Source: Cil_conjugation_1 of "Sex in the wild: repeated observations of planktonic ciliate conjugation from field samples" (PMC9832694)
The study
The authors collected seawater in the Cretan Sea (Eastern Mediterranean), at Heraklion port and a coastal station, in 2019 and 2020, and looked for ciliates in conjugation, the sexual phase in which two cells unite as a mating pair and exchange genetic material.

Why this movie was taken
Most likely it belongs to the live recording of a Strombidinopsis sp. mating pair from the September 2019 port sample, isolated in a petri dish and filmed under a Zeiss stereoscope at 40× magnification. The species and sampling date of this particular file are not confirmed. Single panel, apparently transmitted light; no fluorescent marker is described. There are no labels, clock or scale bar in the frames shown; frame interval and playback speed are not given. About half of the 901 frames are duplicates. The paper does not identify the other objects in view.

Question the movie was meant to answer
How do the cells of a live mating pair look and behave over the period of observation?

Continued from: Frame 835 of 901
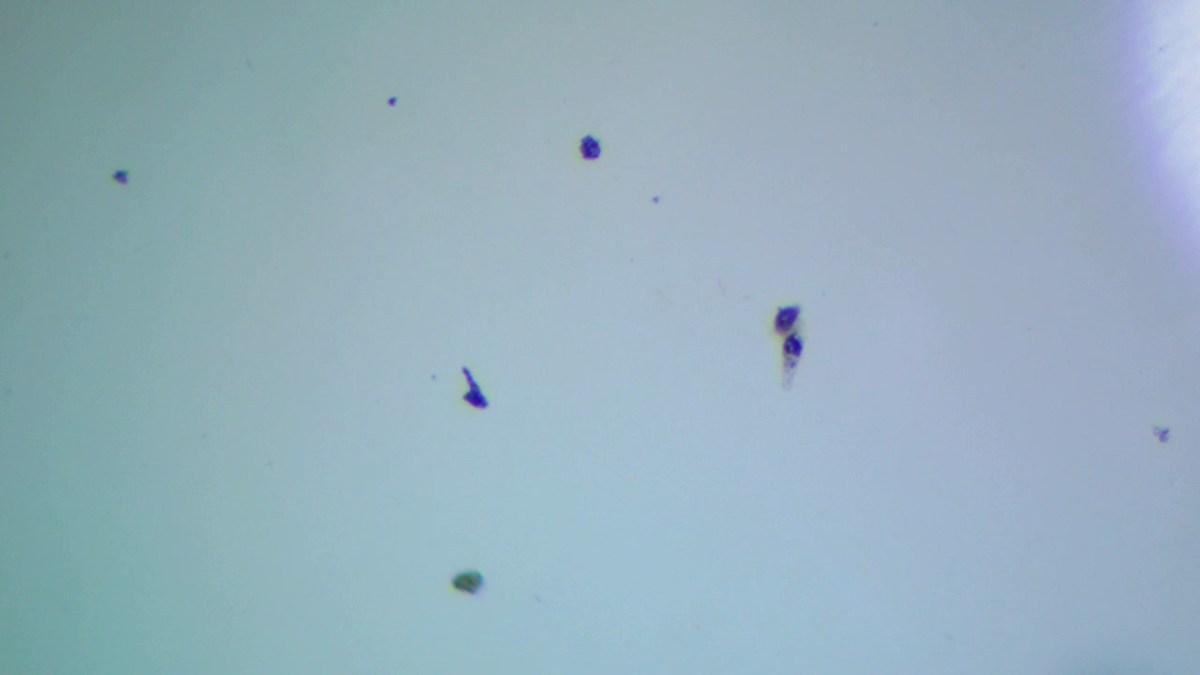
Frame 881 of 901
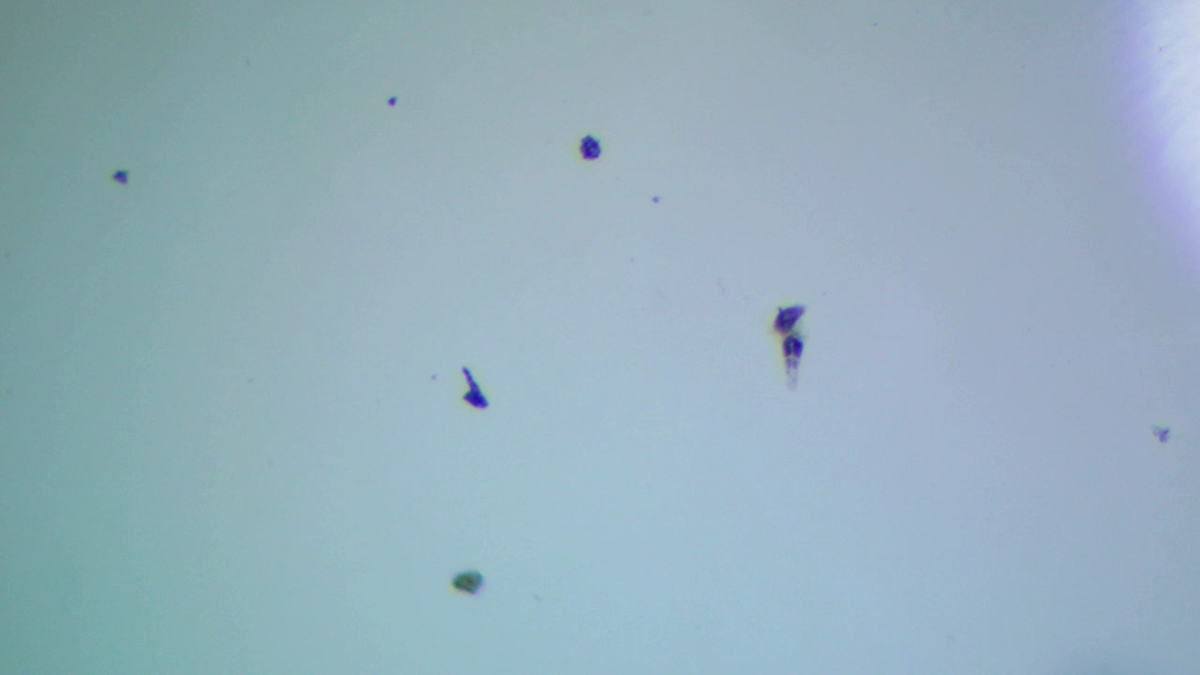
The candidate pair stays joined and the outer partner makes another small swing, with its free corner drawing out into a sharp point during the first half of the interval, then changing little. Its pale spot fades as the interior takes on a streaked look. A tilt back towards side view explains this best, although slight stretching is not excluded. This time the point leans further from its mate's long axis, so the cell stays clear of the fixed knob instead of covering it. The cell is therefore not retracing the path of its last swing, as expected if it hinges freely at the junction.

The tapered partner brings its thin end back into line with its body, while its pale spot becomes a slit between two dense lobes and its specks settle into paired patches below. A small roll could reveal this arrangement without granules moving.

The fringe between the cells looks darker, as membranelles might, but no beating is resolved. The pair neither travels nor loosens its junction.

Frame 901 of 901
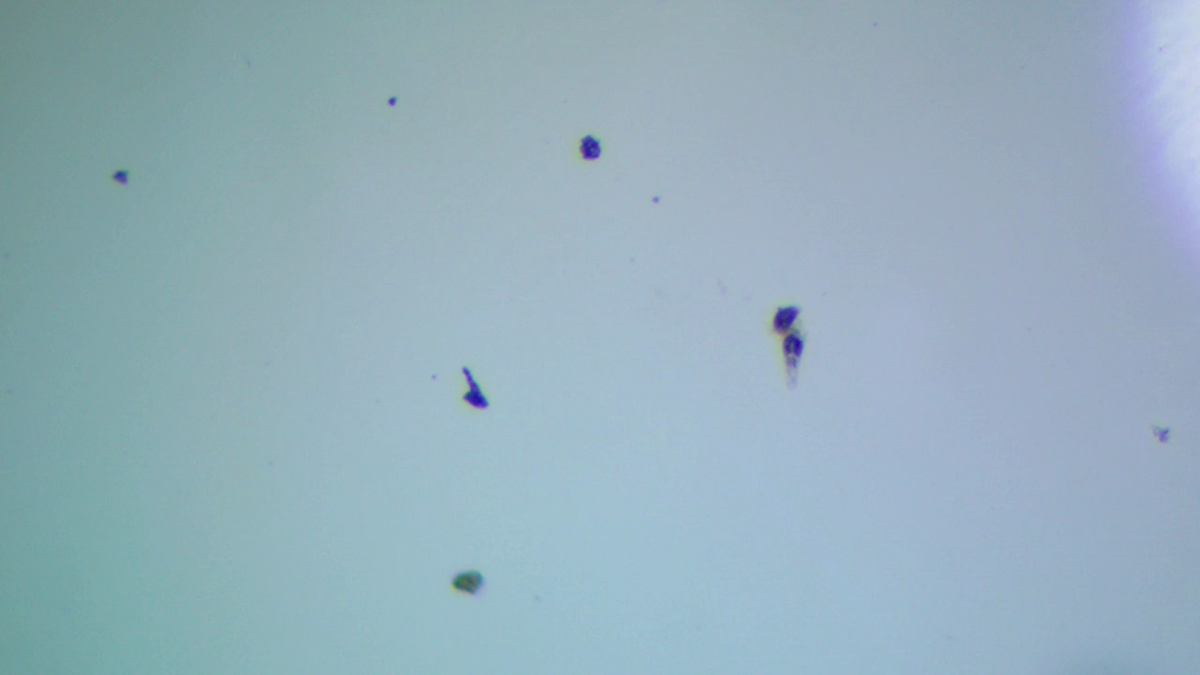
The candidate pair ends the movie still joined, with the outer partner tipping back to a compact, foreshortened view. Its sharp corner draws in smoothly, mostly in the second half of the interval, while its interior darkens and the cell does not widen. Foreshortening therefore still fits better than contraction. This reversal, soon after the corner extended, favours rocking about the junction over steady one-way rotation for these late movements.

In the tapered partner, the pale slit rounds into a spot again and the paired patches merge into one, leaving the thin end clear with a faint outline. A small roll would superimpose the patches without moving granules. Compared with its first full side view, the clear end is now blunt, about half as wide again near its tip, and slightly shorter. A stiff lorica should not change like this, so a soft cell end is more likely, though the species stays unsettled.

Throughout, the outer cell swung and nodded about a junction that hardly travelled and never parted, as expected of a firmly attached mating pair. Weak ciliary beating probably drives this, but membranelle beating, membrane fusion and nuclear exchange remain unseen, so conjugation is inferred from the lasting union.

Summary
The system is probably two planktonic ciliates joined for sex. In studied species, such partners fuse membranes, exchange gametic nuclei and then separate (PMC7074782). Here the two bodies stay attached throughout, but their nuclei are unseen. At frame 1 they lie close together around a pale cleft. By frame 129 the outer partner has swung out to show a dense cone, its mate a tapered body with a clear end. From frames 179 to 901 the outer cell repeatedly nods between round, oval and pointed views, while its free end swings from one side of its mate's long axis to the other. Its mate's axis turns by nearly 40° up to about frame 300 and then hardly at all, so the outer cell hinges at a flexible junction. Foreshortening explains most of its changes better than contraction. The junction hardly travels. Weak ciliary beating is the probable drive, but a local current is not excluded. The lapse near frame 479 was optical.

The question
The movie answers the question partly. It clearly shows appearance and whole-body behaviour: two dense bodies stay attached, one swings about the other, and neither separates nor swims away (compare frames 1, 129, 385, 805 and 901). A companion file of the same dish (Cil_conjugation_4), later because it shows a speck that settled here by about frame 620, adds the ending: the outer partner swings widely, breaks free and swims off broad end first, leaving its mate in place. This confirms two whole cells, one at least motile, and fits union near the broad ends. It does not prove conjugation, because fusion, meiosis and nuclear exchange are invisible, and late division or disturbance could also end in parting. Without a clock or scale, speed and cell size remain unknown.

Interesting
1. The partners look unequal: one is dense almost throughout, the other has a clear, speckled taper (frames 257 and 901). That taper blunts by about half in width during the movie and is shorter and rounder still in the companion files. A rigid lorica would not do this; slow rounding of a stressed or changing cell might. The change is clear, its meaning is not. Higher magnification, nuclear staining and single-cell sequencing could decide.

2. The pair swings yet makes no headway. The knob beside it is not part of either cell: it keeps its place in the dish throughout, is only covered and uncovered, and stays behind when the outer cell leaves. It could be debris or an anchor. Since the freed cell swims quickly and its mate stays put, being held, perhaps through the mate, explains the lack of travel better than a lack of motility in the outer cell. High-speed imaging with tracer beads would test it.

3. A pale fringe, briefly showing bristles (frame 669), sits at the tapered partner's broad end. Membranelles are expected there, but it shows no clear flicker, and a pale, motionless fan remains there after the outer cell departs in the companion file. It may be resting cilia or clear material holding the cells. Confidence is moderate for a lasting structure, low for its identity. Tubulin and mucus staining would test this.

